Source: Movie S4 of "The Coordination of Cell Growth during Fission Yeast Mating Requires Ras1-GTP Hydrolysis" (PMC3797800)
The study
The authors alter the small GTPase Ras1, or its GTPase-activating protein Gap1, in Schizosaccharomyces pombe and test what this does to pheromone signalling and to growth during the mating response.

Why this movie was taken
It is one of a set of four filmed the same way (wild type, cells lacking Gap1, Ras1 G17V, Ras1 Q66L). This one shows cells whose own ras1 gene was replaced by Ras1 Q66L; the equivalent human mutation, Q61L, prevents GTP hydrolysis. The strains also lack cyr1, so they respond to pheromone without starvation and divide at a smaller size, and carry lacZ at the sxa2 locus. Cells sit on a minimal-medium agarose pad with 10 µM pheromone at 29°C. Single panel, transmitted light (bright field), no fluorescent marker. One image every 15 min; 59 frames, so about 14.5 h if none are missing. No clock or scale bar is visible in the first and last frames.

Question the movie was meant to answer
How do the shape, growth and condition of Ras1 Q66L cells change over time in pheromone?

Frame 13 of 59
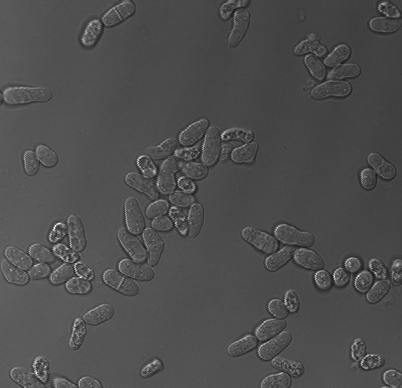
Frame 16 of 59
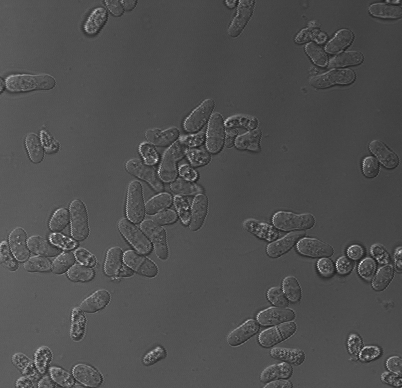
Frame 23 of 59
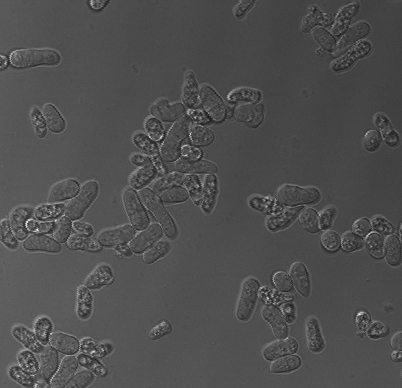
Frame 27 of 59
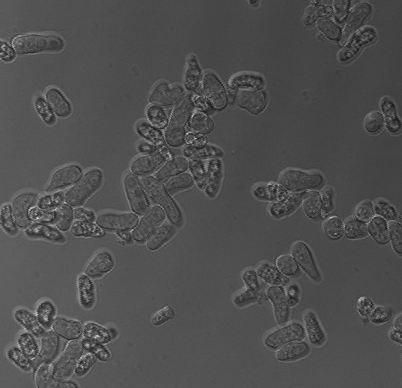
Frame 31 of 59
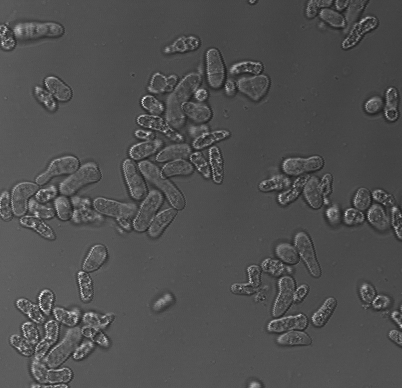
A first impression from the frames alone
Cells that taper and then still build a septum tend to collapse, in one case in the daughter with the tapered end. Seen: a rod tapered at one end carries septum-like lines in frames 12-14 and collapses whole by frame 15. In the same group a second cell, already pointed at one end, builds a septum in frames 19-20; by frame 22 the daughter with the pointed end has shrivelled while the rounder sister stays full and later elongates. Inference: the dangerous state may be the overlap of pheromone-type tip growth with an unarrested division, when wall synthesis must serve two sites, rather than either process alone. The notes treat cleavage and polarization as separate risks. Two clear cases make this a hypothesis only.

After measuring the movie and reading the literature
Yeast often burst as daughters separate, tapered or not
In pheromone, yeast with stuck-on Ras1 burst or shrivelled at 12 of 24 scored divisions, just as the daughters came apart, and since 9 of those 12 were not tapered, a clash between tip growth and division is not needed to explain it.

The two cells are as described, with small timing corrections. In the right-hand group a rod narrower at one end shows septum lines in frames 12-14 and is wholly collapsed at 15. Its neighbour has a septum from 18; by 21 the pointed daughter has shrivelled and the round sister is full. A third tapered divider loses its narrow-end daughter at 22. Width ratios separate these three (0.73-0.77) from thirteen other dividers (0.82-0.99).

What is missing comes first. No formal hazard was computed for non-dividing cells; about 12 further collapses in this movie happened away from any division, so separation accounts for roughly half of those noted. The wild-type movie has too few cells to serve as a control. Scoring was by one unblinded eye.

The inference does not survive the comparison the first reader asked for. Of 24 scored divisions, 12 collapsed within one frame of separation, and 9 of those 12 were not tapered. In the period when all tapered cases occur the figures are 3 of 3 tapered and 6 of 10 untapered (one-sided p = 0.29 by hand). One plain rod septates at 9-11 and both daughters burst at 12; another septates at 23-25 and both are collapsed at 26. Tapered cells without a visible septum collapse too. The lost daughter had the narrower end in four cases, the wider in two. A taper effect is neither shown nor excluded.

Other movies: the G17V movie has one tapered divider that collapses, but also plain rods that each lose a daughter; cells lacking Gap1 show a plain rod bursting. With active Cdc42 labelled, 4 of 9 divisions end in ghosts (S8 3/5, S7 1/4). In five septated S8 cells, tip label is 0.56-1.47 times cytoplasm and septal label 2.6-3.6, while interphase growing tips read 3.05 and 3.88. Two strong sites at once were not seen, though one cell had tip and ring spots together and survived, and Fig 9 shows a septated cell with a faint tip rim. Fig 9 also shows the S8 cells under the other genotype, so S7/S8 strain names are uncertain.

Seen: rupture at separation without taper. Untested: why. Lysis at this step is known when Bgs4 is impaired. The source paper plots death but does not link it to division in what I read. Some shrivelled cells refill, so collapse is not always death. A test: G1 arrest before pheromone, with every cell tracked.

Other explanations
(1) Reader's model, overlap of tip growth and septum: about 15%. For: 3/3 in S4, one S3 case; Fig 9 septated cell with faint tip rim. Against: 6/10 untapered in the same period; no strong tip CRIB in 5/5 septated S8 cells; the one early tip-plus-ring cell survived. Needs bigger tapered sample.
(2) Background death coinciding with division: about 17%. For: about 12 septum-free collapses in S4. Against: 12/24 divisions collapsing inside a one-frame window, and 4/9 in CRIB movies. The needed hazard comparison was not run because cells were not tracked individually.
(3) Unequal daughter size or off-centre septum: about 3%. B7 fits; R2, A3 and A4 do not.
(4) Focus or drift artefact: excluded by intact neighbours in the same frames.

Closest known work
PMC8706178 (opened, passages), nearest: loss of Bgs4 glucan synthase activity causes lysis mainly in the medial region at onset of septum degradation and cell separation. Same: moment and look. Differs: wall-enzyme depletion or drugs, not Ras1 and pheromone. Left as new: only that a share of pheromone deaths in Ras1-GTPase-defective cells falls at separation.
PMC3224761 (opened, passages): SIN inhibits MOR so tip growth does not compete with cytokinesis. Same concept as the reader's model; no pheromone and no lysis at separation in passages read.
PMC13108886 (opened, passages): ras1.G17V prolongs Cdc42 signalling in mating; no lysis at division found.
PMC5409535 (opened, passages): dead cells in mating attributed to deregulated fusion attempts.

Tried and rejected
Taper as predictor (3/3 vs 6/10, not separable); tapered daughter as specific victim (4 narrower, 2 wider); two simultaneous Cdc42 sites (not seen in 5 septated S8 cells); wild-type control (too few cells); D3 first scored tapered, measured 0.87, moved to untapered; separation as the cause of all death (about 12 collapses elsewhere). Automatic segmentation not attempted because cells touch.

